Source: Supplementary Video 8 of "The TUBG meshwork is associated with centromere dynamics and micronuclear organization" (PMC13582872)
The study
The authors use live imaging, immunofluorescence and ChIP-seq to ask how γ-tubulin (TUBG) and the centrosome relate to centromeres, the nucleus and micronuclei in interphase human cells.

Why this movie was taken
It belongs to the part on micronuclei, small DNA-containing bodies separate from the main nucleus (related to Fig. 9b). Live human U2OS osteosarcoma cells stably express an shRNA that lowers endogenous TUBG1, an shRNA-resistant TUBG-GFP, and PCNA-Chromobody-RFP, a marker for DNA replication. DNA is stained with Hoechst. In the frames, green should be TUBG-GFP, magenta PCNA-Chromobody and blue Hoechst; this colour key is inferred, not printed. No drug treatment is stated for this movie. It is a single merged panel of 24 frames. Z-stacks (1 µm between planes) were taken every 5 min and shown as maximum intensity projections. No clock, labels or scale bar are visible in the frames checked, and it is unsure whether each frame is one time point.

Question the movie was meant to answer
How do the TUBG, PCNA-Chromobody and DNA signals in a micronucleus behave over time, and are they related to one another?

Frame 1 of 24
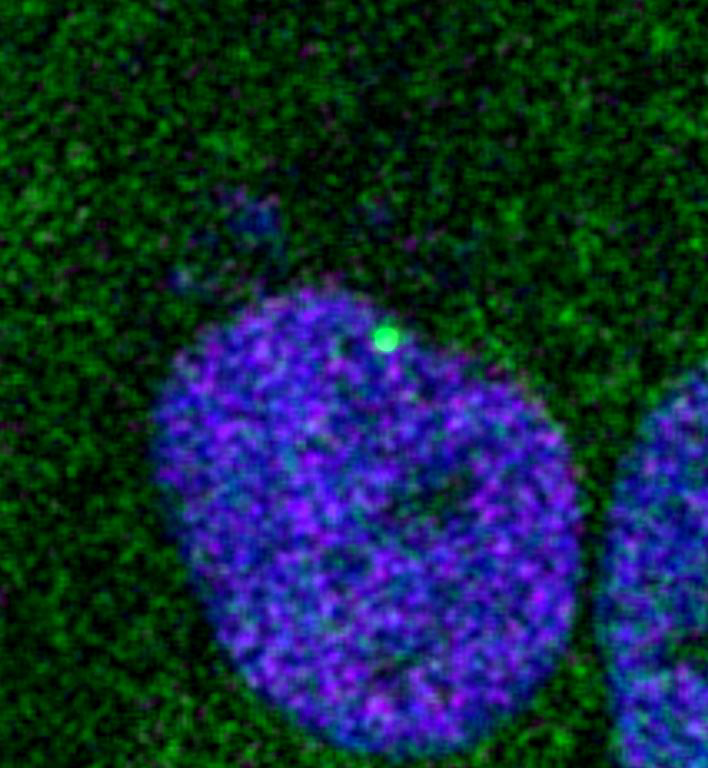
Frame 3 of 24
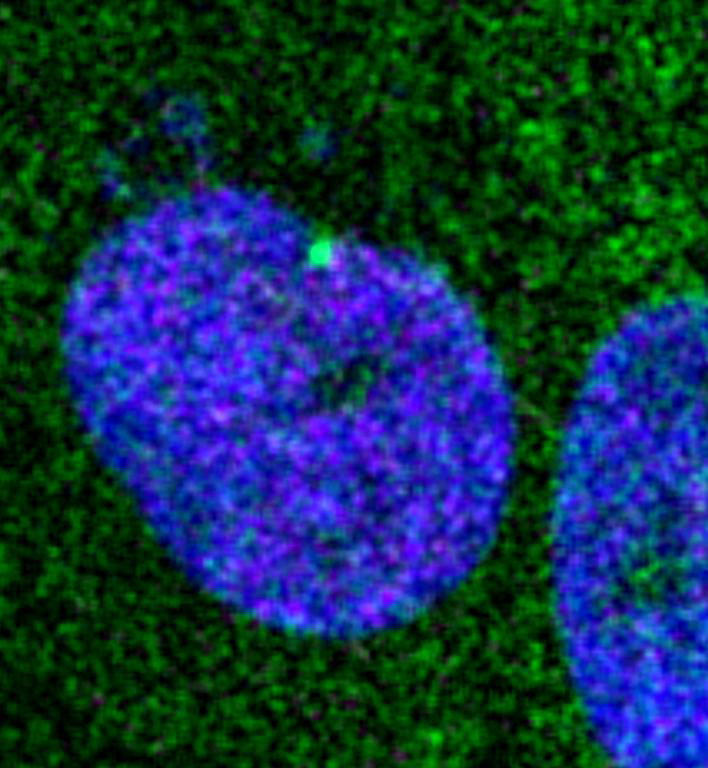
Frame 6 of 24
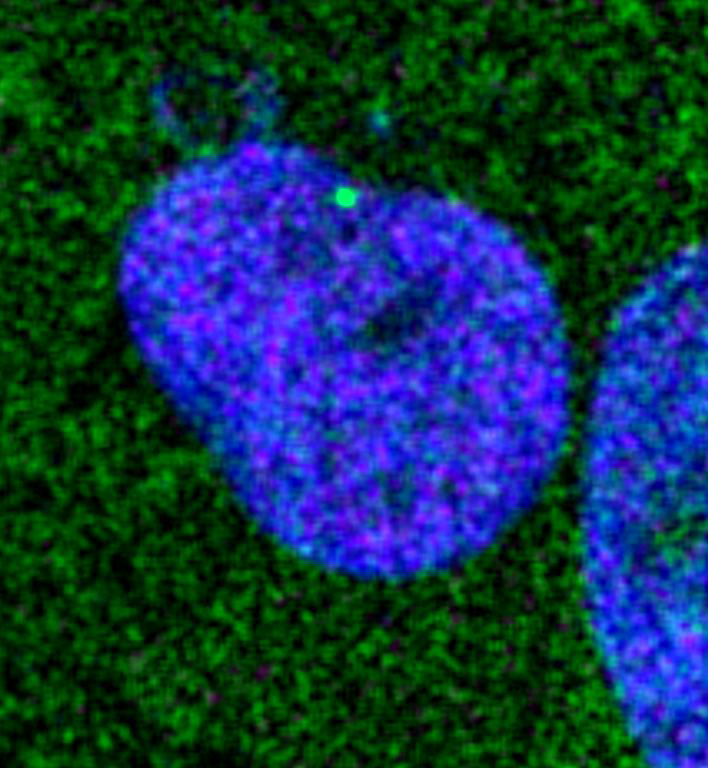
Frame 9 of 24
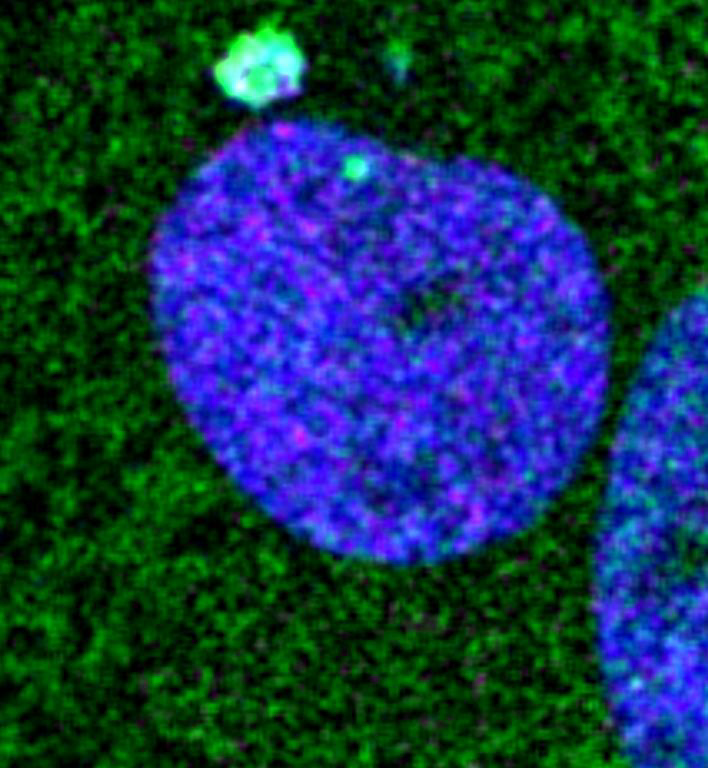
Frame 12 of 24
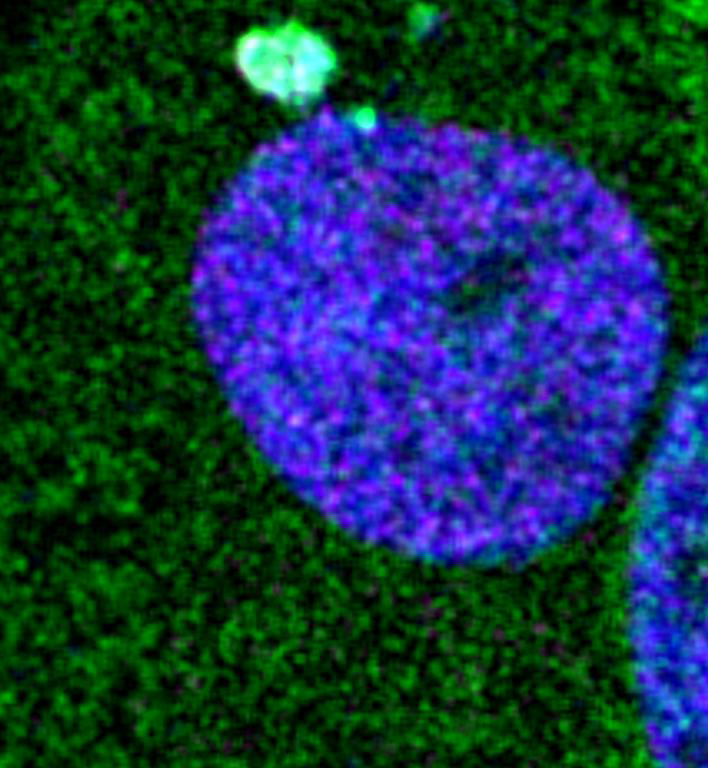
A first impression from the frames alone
A hollow, weakly stained micronucleus-like ring becomes a solid body rich in TUBG, Hoechst and PCNA within about three frames, and stays so. In frames 1-6 the body is a thin Hoechst ring with almost no TUBG or PCNA. In frame 7 it shrinks and TUBG arcs appear. By frame 9 it is filled, and all three signals persist to frame 24. The switch is abrupt and not reversed. Envelope rupture is known to expose micronuclear chromatin to cytosol, but mixing alone cannot make a body brighter than its surroundings, so binding or trapping is inferred. A triggered change in a degradative compartment is a serious alternative.

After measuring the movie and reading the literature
Small extra nuclei abruptly fill with γ-tubulin
In one cell a pale, hollow-looking micronucleus filled within about three frames with γ-tubulin and a probe for the replication protein PCNA and stayed full, and in a second movie one of two small micronuclei followed went from shutting γ-tubulin out to holding about twice the cytosol level; a broken envelope is a likely but untested cause.

The cause of this event is untested: neither movie carries a reporter of envelope integrity, and raw stacks and the Fig. 9 image were not available.

What is seen is clear. A micronucleus, a stray piece of chromatin in its own envelope, appears in Video 8 as a thin, broken Hoechst ring for six frames, with TUBG no higher than in cytosol. At frame 7 it rounds up and a green arc appears on one edge; by frame 9 it is full, and stays so to frame 24. TUBG goes from about zero excess to 40, 85 and 126, then saturates. The PCNA probe rises 8- to 16-fold and ends above the main nucleus. Cytosol and nuclear green stay flat. The centrosome rises a little over frames 7-9, within its earlier range.

Two parts of the first reading need narrowing. Magenta adds equally to red and blue, so raw blue overstates DNA; corrected Hoechst rises about 1.5-fold at most frames. And contraction is brief: the area recovers by about frame 10.

The TUBG part repeats in Video 7, in one of two small micronuclei followed. It holds TUBG out, at 0.55-0.68 of cytosol, for six measured frames, reaches 1.53 at frame 40 and about twice cytosol from frame 41, and does not reverse. The other did not fill, judged by eye. The full three-signal event therefore rests on one micronucleus, and the TUBG switch on two.

Exclusion followed by enrichment suggests a barrier lost and something inside that binds, as known for cGAS after rupture. I give this about 55%. Against it: exclusion could not be resolved in Video 8; the PCNA probe rises although loss of import should lower it; Lamin B persists, and its interior signal about doubles in Video 7. Recruitment into an intact micronucleus, and a degradative compartment, remain open.

The source paper already reports the core: TUBG accumulation coinciding with PCNA and DNA signal (Fig. 9b, Video 8) and passage from envelope to interior (Fig. 9a, Video 7), without claiming causation. It does not discuss rupture, and the reviewers' file does not name it. What is left as new is small: a rupture-like reading of two switches, and a caution about the blue channel. An NLS reporter, with free GFP and an unrelated RFP nanobody as controls, would decide between them.

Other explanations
1. Recruitment of TUBG and PCNA to an intact micronucleus (the paper's leaning, though it disclaims causality), about 22%. FOR: TUBG-PCNA complexes reported by the same group (PMC8219688); lamin persists; PCNA rises. AGAINST: sudden loss of exclusion in one frame in Video 7. Not excluded.
2. Degradative or autophagic compartment, or dying fragment with broadband signal, about 14%. FOR: three colours rise together in Video 8, and red as well as green rises in Video 7 (about twofold). AGAINST: GFP dims in acid (established knowledge); the Video 7 body began as a lamin-ringed micronucleus. No LysoTracker or LC3 test.
3. Body moved into the imaged depth, about 5%. AGAINST: the ring is visible from the start, and Hoechst rises about 1.5-fold while PCNA rises 8- to 16-fold. Raw stacks not available.
4. Display or mixing artefact for the whole event, about 4%; it does account for most of the raw blue rise.
DNA synthesis as the source of the Hoechst rise was not tested and is not needed.

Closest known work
PMC13582872 (source, opened): the nearest, same event and same coincidence of three signals. What is left: the TUBG exclusion before the switch in Video 7, the lack of reversal, the transient contraction, and the colour-mixing correction.
PMC8219688 (opened, passages): same group, TUBG assists PCNA loading on chromatin; the search returned nothing on micronuclei.
PMC9894866 (opened, passages): irreversible rupture and cGAS recruitment to only some ruptured micronuclei; same logic, other protein.
PMC8080619 (opened, passages): review of micronucleus rupture; the passages returned do not describe TUBG or PCNA accumulation.
PMC11445188 (opened, passages): laser-induced rupture and repair proteins; not TUBG or PCNA.
PMC10837050 (opened, only the abstract returned): abrupt rupture and cGAS accumulation.
PMC3749778: not in the open collection, not read.

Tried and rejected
A first segmentation script failed. The automatic mask of frames 1-2 merged with the nuclear rim, so those values from a check are not used. Raw blue was rejected as a DNA measure. A focus or gain change was judged unlikely from flat cytosol and nuclear green; the centrosome alone is a weak control because it is saturated and variable. The second dot in Video 8 is not counted as a repeat: z was already 3.1 at frame 4. Lasting shrinkage was rejected, as area recovers. A claim that red rises only slightly in Video 7 was withdrawn: it about doubles. The non-switching micronucleus and neighbouring lobes in Video 7 were judged by eye only.

